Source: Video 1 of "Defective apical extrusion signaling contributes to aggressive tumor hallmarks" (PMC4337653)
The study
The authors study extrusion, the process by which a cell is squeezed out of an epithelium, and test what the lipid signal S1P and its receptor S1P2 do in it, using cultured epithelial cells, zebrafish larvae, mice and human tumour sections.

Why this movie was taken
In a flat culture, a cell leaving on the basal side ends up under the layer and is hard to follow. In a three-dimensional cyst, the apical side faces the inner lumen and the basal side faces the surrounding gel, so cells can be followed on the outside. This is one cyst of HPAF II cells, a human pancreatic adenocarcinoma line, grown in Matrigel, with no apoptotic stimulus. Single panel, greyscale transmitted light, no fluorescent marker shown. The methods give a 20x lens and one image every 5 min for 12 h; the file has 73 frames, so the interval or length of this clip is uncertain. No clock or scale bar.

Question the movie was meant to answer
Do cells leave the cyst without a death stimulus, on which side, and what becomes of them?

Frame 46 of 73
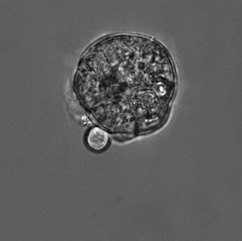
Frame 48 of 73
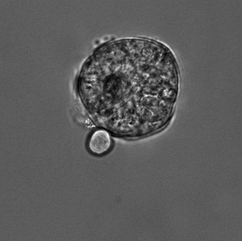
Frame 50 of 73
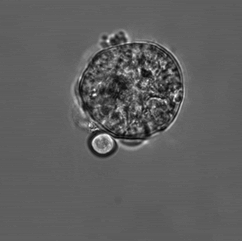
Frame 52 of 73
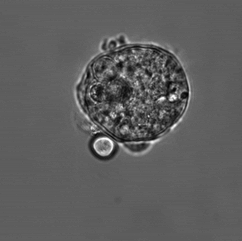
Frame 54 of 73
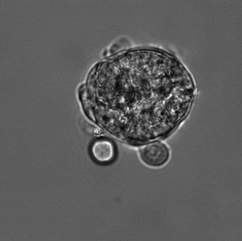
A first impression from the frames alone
The fragmenting body may have been a refractile dying cell inside the layer that moved to the basal edge and was expelled. Seen: a very bright ring-like body lies just inside the margin at frame 46 and is still there at frame 48. By frame 52 bright material and a dark spot lie at the margin at the same level. At frame 54 they form a small point on the margin, at frame 56 an irregular refractile cluster outside it, and at frame 58 a granular, dark-rimmed body. The notes treat the outside cluster as appearing without a visible origin. Inference: if this is one object, the cell was already abnormal before it left. At least one basal exit would then be the removal of a spontaneously dying cell, alongside cells that leave looking intact. The turning cyst and focus changes make identity across frames uncertain.

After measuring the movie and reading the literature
Debris-like clump leaves cyst; its origin not traced
In one pancreatic-cancer cyst, one clump that already looks broken up emerges on the outer (basal) side, but frame-by-frame tracking does not show that it is the bright ring seen inside about ten frames earlier, and no death marker was used.

The claim needs three tests. First, the bright ring inside the layer must be the same object as the cluster outside. Second, the cell must be dying before it crosses. Third, this should recur. The first came out against the claim; the second cannot be run without a death marker or depth; the third cannot be run, because no other movie exists and this is one event in one cyst.

The images the first reader listed are there. Full-rate tracking changes their meaning. The bright body is older than frame 46, linking back to about frame 31, and it does move outward, from 27 px deep at frame 42 to about 10 px at 50-51. Then it reads deeper again while a separate bright signal begins on the edge at about frame 54. Only 5 of 54 forward settings end in the outside cluster. Backward, all 54 from the upper part meet the edge point at frame 54 and lose the interior; 15 of 54 from the lower part reach the ring through a jump. A broken bright chain touching the margin at frame 53 keeps a partial contribution possible. The dark spot stays behind and lies under the upper-right bulge.

The second stage of the story, that the clump was already degraded at exit, is likelier but also unproven. Among six exits compared, three were smooth on emergence and three rough; the right cluster is rough. Yet ordinary cyst interior overlaps its texture, focus differs between the objects, and the rough upper-left group was followed by a rounder profile. In zebrafish, cells that survive basal extrusion also bleb as they leave. So a broken-up look is not a death signal by itself.

The source paper says of this video that some cells extrude and die. It shows caspase-marked HPAF II cells leaving monolayers basally and about 16% of untreated cysts with basal dying cells. It does not give the order for this event. The nearest paper opened, PMC6030118, filmed dying MDCK cells leaving cysts basally and checked caspase-3. What is left as new is at most one unmarked example.

Seen: an outward-moving bright body, and a granular clump emerging at the same place. Untested: identity, death, order and mechanism. A caspase reporter with membrane label in z-stacks would decide.

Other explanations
These overlap and need not sum to one.
(a) Two objects: ring stays inside, a different body reaches the edge. FOR: 49 of 54 forward settings do not end in the cluster; separate kymograph tracks. AGAINST: same place and time; bright chain at 53. About 0.5.
(b) Debris already outside turns into view over the rim. FOR: cyst turns; a refractile body already lay at the lower-left edge by frame 8. AGAINST: grows from a point at the edge. About 0.15.
(c) Living cell blebbing as it squeezes out. FOR: rough upper-left group followed by rounder profile. AGAINST: right cluster stays split. About 0.2.
(d) Ring is a vacuole or focus effect rather than a dying cell. FOR: the bright spot persists about 15 frames before 46; ring form mainly in one frame; rim and contents of the upper-right cell change between dark and bright over 58-70. AGAINST: it moves outward some 15 px over 42-51. About 0.45.

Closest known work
Nearest opened: PMC6030118 (passages). Same: dying cells leave a 3D cyst basally, filmed and checked with caspase-3, and without a drug when CEP131 is in excess. Differs: MDCK, centrosome aberration. Left as new: at most one unmarked HPAF II example.
PMC4337653 (source, passages and figures 4, 5, 6, 10): basal exit of caspase-positive HPAF II cells in monolayers and unstimulated cysts with basal dying cells; no order for a tracked cyst event.
PMC8664939 (opened, passages): in zebrafish KRas cells leaving basally, all invaders bleb and lose apical membrane, and many die and fragment after internalization. It supports caution: blebbing at exit need not be death.
PMC10203339 (opened, passages): basal extrusion in pancreatic cancer linked to non-apoptotic EMT.
PMC5158079, PMC13181137 (abstracts only): epithelial engulfment of dead cells, relevant only to the globule idea.

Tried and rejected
Whole-ring expulsion by tracking: 5 of 54 forward settings, not supported. Polar registration of the turning: correlations 0.24-0.63, too weak to use. Dark spot as part of the expelled body: rejected. Texture as proof of death: rejected after a check (interior overlap, rough upper-left group, different focus). Exit null of 0 of 11 is small and the body mask smooths bulges. Boxes were hand-placed. Not possible with this file: caspase, membrane dye, z-stack, second movie.

